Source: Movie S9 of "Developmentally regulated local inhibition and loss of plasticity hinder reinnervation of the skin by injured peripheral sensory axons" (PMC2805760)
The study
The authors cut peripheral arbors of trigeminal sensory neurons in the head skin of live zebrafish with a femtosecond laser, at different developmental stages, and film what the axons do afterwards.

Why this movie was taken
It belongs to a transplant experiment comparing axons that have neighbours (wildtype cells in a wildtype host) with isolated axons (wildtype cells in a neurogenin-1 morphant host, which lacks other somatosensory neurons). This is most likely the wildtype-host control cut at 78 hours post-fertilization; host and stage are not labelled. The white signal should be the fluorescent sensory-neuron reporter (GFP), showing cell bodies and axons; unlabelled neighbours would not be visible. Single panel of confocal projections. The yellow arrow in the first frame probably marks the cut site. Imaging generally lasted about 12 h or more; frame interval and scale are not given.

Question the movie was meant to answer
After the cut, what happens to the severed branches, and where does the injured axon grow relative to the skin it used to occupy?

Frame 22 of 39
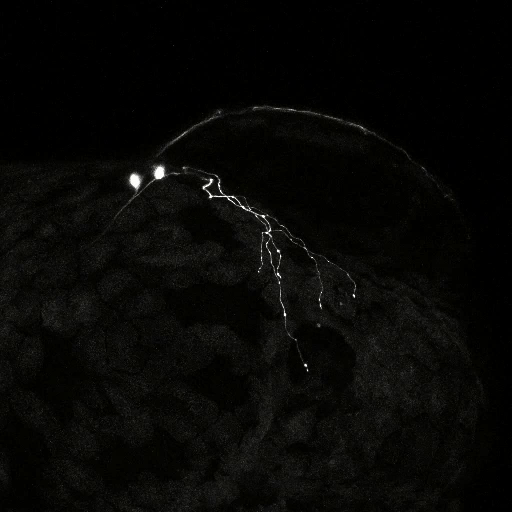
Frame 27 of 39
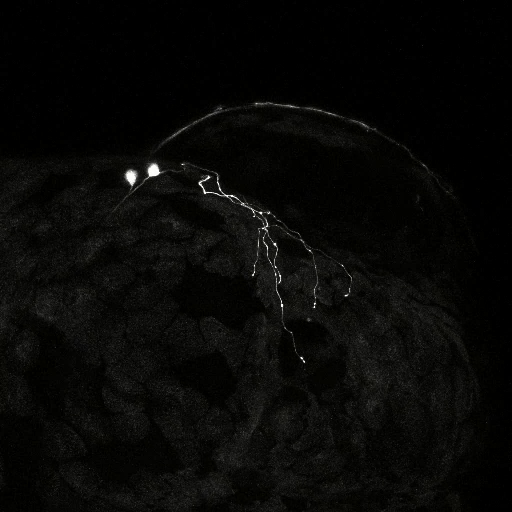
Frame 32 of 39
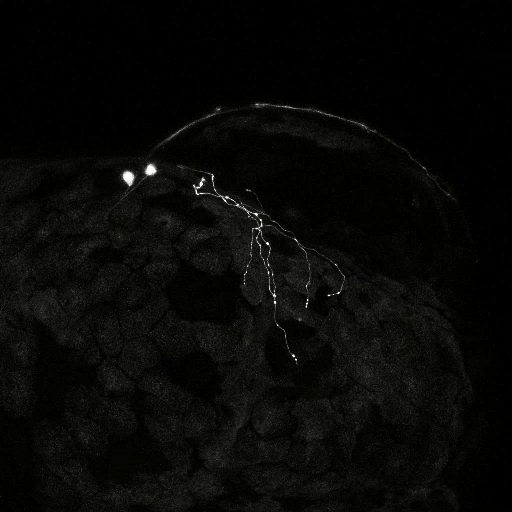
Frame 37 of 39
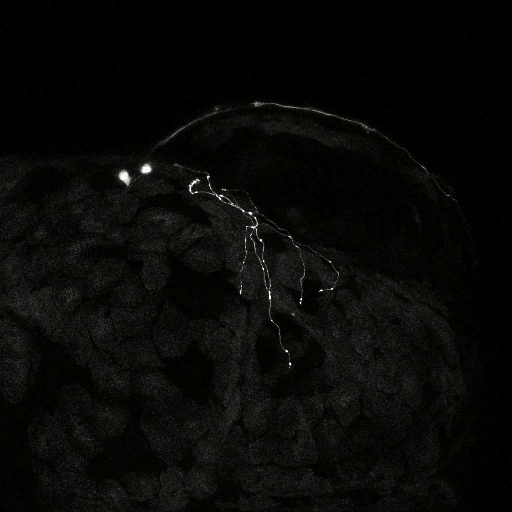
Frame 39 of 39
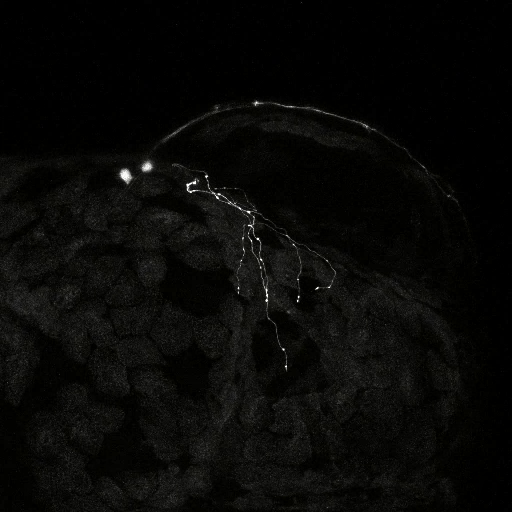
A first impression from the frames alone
A sprout crosses the tissue border, makes a U-turn and grows back toward its cell body parallel to its own trunk. Seen: the trunk lies along the border between faintly textured tissue and a dark dome, perhaps the eye. The sprout leaves outward into the dome, bends at about frame 32, runs back along the trunk during frames 33-35, pauses, then closes most of the gap by the end. The outermost branch also hooks back toward the arbor. Inference: two turns toward the arbor suggest a boundary cue or surrounding unlabelled axons redirecting growth; the dome edge is an alternative to repulsion by neighbours. The nearly parallel run could mean the sprout follows an unseen track.

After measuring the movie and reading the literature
A new nerve branch curves back toward its trunk
After part of a fish skin nerve cell was cut, one new twig grew from a surviving branch over what is probably the eye, bent by roughly 75 degrees and came back to within about 5 micrometres of its own trunk; the authors drew this bend in a figure without discussing it, and its cause is untested.

What is missing comes first. No marker for neighbours, skin or depth exists in this movie, no manipulation tests a cue, and the arched sprout is one event in one arbor. Its cause is therefore open.

What is seen: at frame 28 a sprout appears on the eye side of the trunk. Intensity at its base jumps from 13-30 in the ten frames before to 121. It crosses the visible border, bends at frames 31-32 and returns to about 5 px from its trunk by frame 35. Field drift does not explain it.

The description needs correction. The sprout's own bend is 65-90 degrees by three traces and an automatic tip. Counted from the trunk's outward direction, though, its final course is reversed by about 156 degrees, so growth back toward the cell body is right. The return leg is not parallel: it converges at about 24 degrees. The gap closes from 19.4 to 4.5 px before the pause, not after it. The bend lies beyond the brightness border, not at it. The hook of the outer branch is confirmed: 147 degrees against 15 earlier. Of five new growths traced in this arbor, these two turn most; the others turn 56, 44 and 30 degrees.

Do other animals do it? A backward run appears in 1 of 5 movies opened, the 54 hpf case, where sprouts curl by 196 and 190 degrees over head skin with no dome alongside. In the movie matching the ngn-1 morphant host, two paths bend by 94 degrees or more, without running back. So strong turns do not require the eye border. This does not show that no cue acts here: stages differ, the morphant field contains other labelled axons, and the two strongest turns in the main arbor are both on the eye side, which goes against a purely random account.

The source paper already draws both shapes in Figure 3F, which is this same axon. Its text links sharp turning at 78 hpf to former territory and does not discuss this sprout, which lies on the other side of the trunk. Figures 1-4 were viewed; Figure S2 was not available. Self-contact retraction is known in developing skin axons, but no contact was seen at this bend.

I favour ordinary turning of a late sprout at about 55%, by inference, with neighbour repulsion the main rival. What remains beyond print is a description of one drawn event, so interest is low.

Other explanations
1) Repulsion by unlabelled neighbours (about 20%). For: wild-type host; two turns on the same side of one arbor. Against: bends of 94 degrees or more in the ngn-1 morphant host, but other labelled axons are visible there, so isolation is not clean; no retraction was seen at the bend. Not excluded.
2) Cue from the eye or its border (about 12%). For: both strong turns are on the eye side, and the sprout comes back near the border. Against: it crosses the visible border and bends beyond it; the outer hook lies over textured tissue; supplement 04 turns have no dome beside them. A cue spread over the eye is not excluded.
3) Following its own trunk or an unseen track (about 8%). For: it ends about 5 px from the trunk and stays there. Against: it approaches at about 24 degrees and does not visibly join.
4) Projection artefact (about 5%). The curved eye is flattened, so angle and gap could differ in depth; not testable from these projections. Drift is ruled out as the source.

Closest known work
PMC2805760 (source, opened): nearest. Same axon drawn in Fig. 3F; sharp turns reported at 78 hpf and assigned to former territory. Left as new: only a description of one drawn sprout that turns away from that territory.
PMC3101194 (opened, passages): cut trigeminal and Rohon-Beard axons avoid denervated skin; for Rohon-Beard arbors growth is balanced by retraction. Passages read do not describe a return to the trunk.
PMC9596160 (opened, passages): in development wild-type axons usually retract on self or non-self contact and sister branches keep about 90 degrees apart; klc4 mutants self-fasciculate. No injury.
PMC3780720 (opened, passages): zebrafish lateral-line regeneration, with a few erratic axons after neuromast damage; different nerve.
PMC3352890 and PMC5785010 (listing only): semaphorin repulsion in cornea; a lead only.

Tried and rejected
Minimal-cost sprout lengths from f33 on in a check (path jumped to trunk). First outer-branch traces, 179 and 102 degrees (waypoint spikes), replaced by 147 and 15. Snapped sprout retrace, 476 degrees, failed. A check's pre-sprout null did not cover the sprout base and was replaced by a check. Supplement 11's upper sprout gave 147, 104 and 130 in three traces, so only a range is given. The supplement 05 bridge was withdrawn as a repeat. My earlier '3 of 5' counted bends that do not run backward and is narrowed to 1 of 5. A rate of turning per sprout was not measured; it needs unselected tracing and more animals.

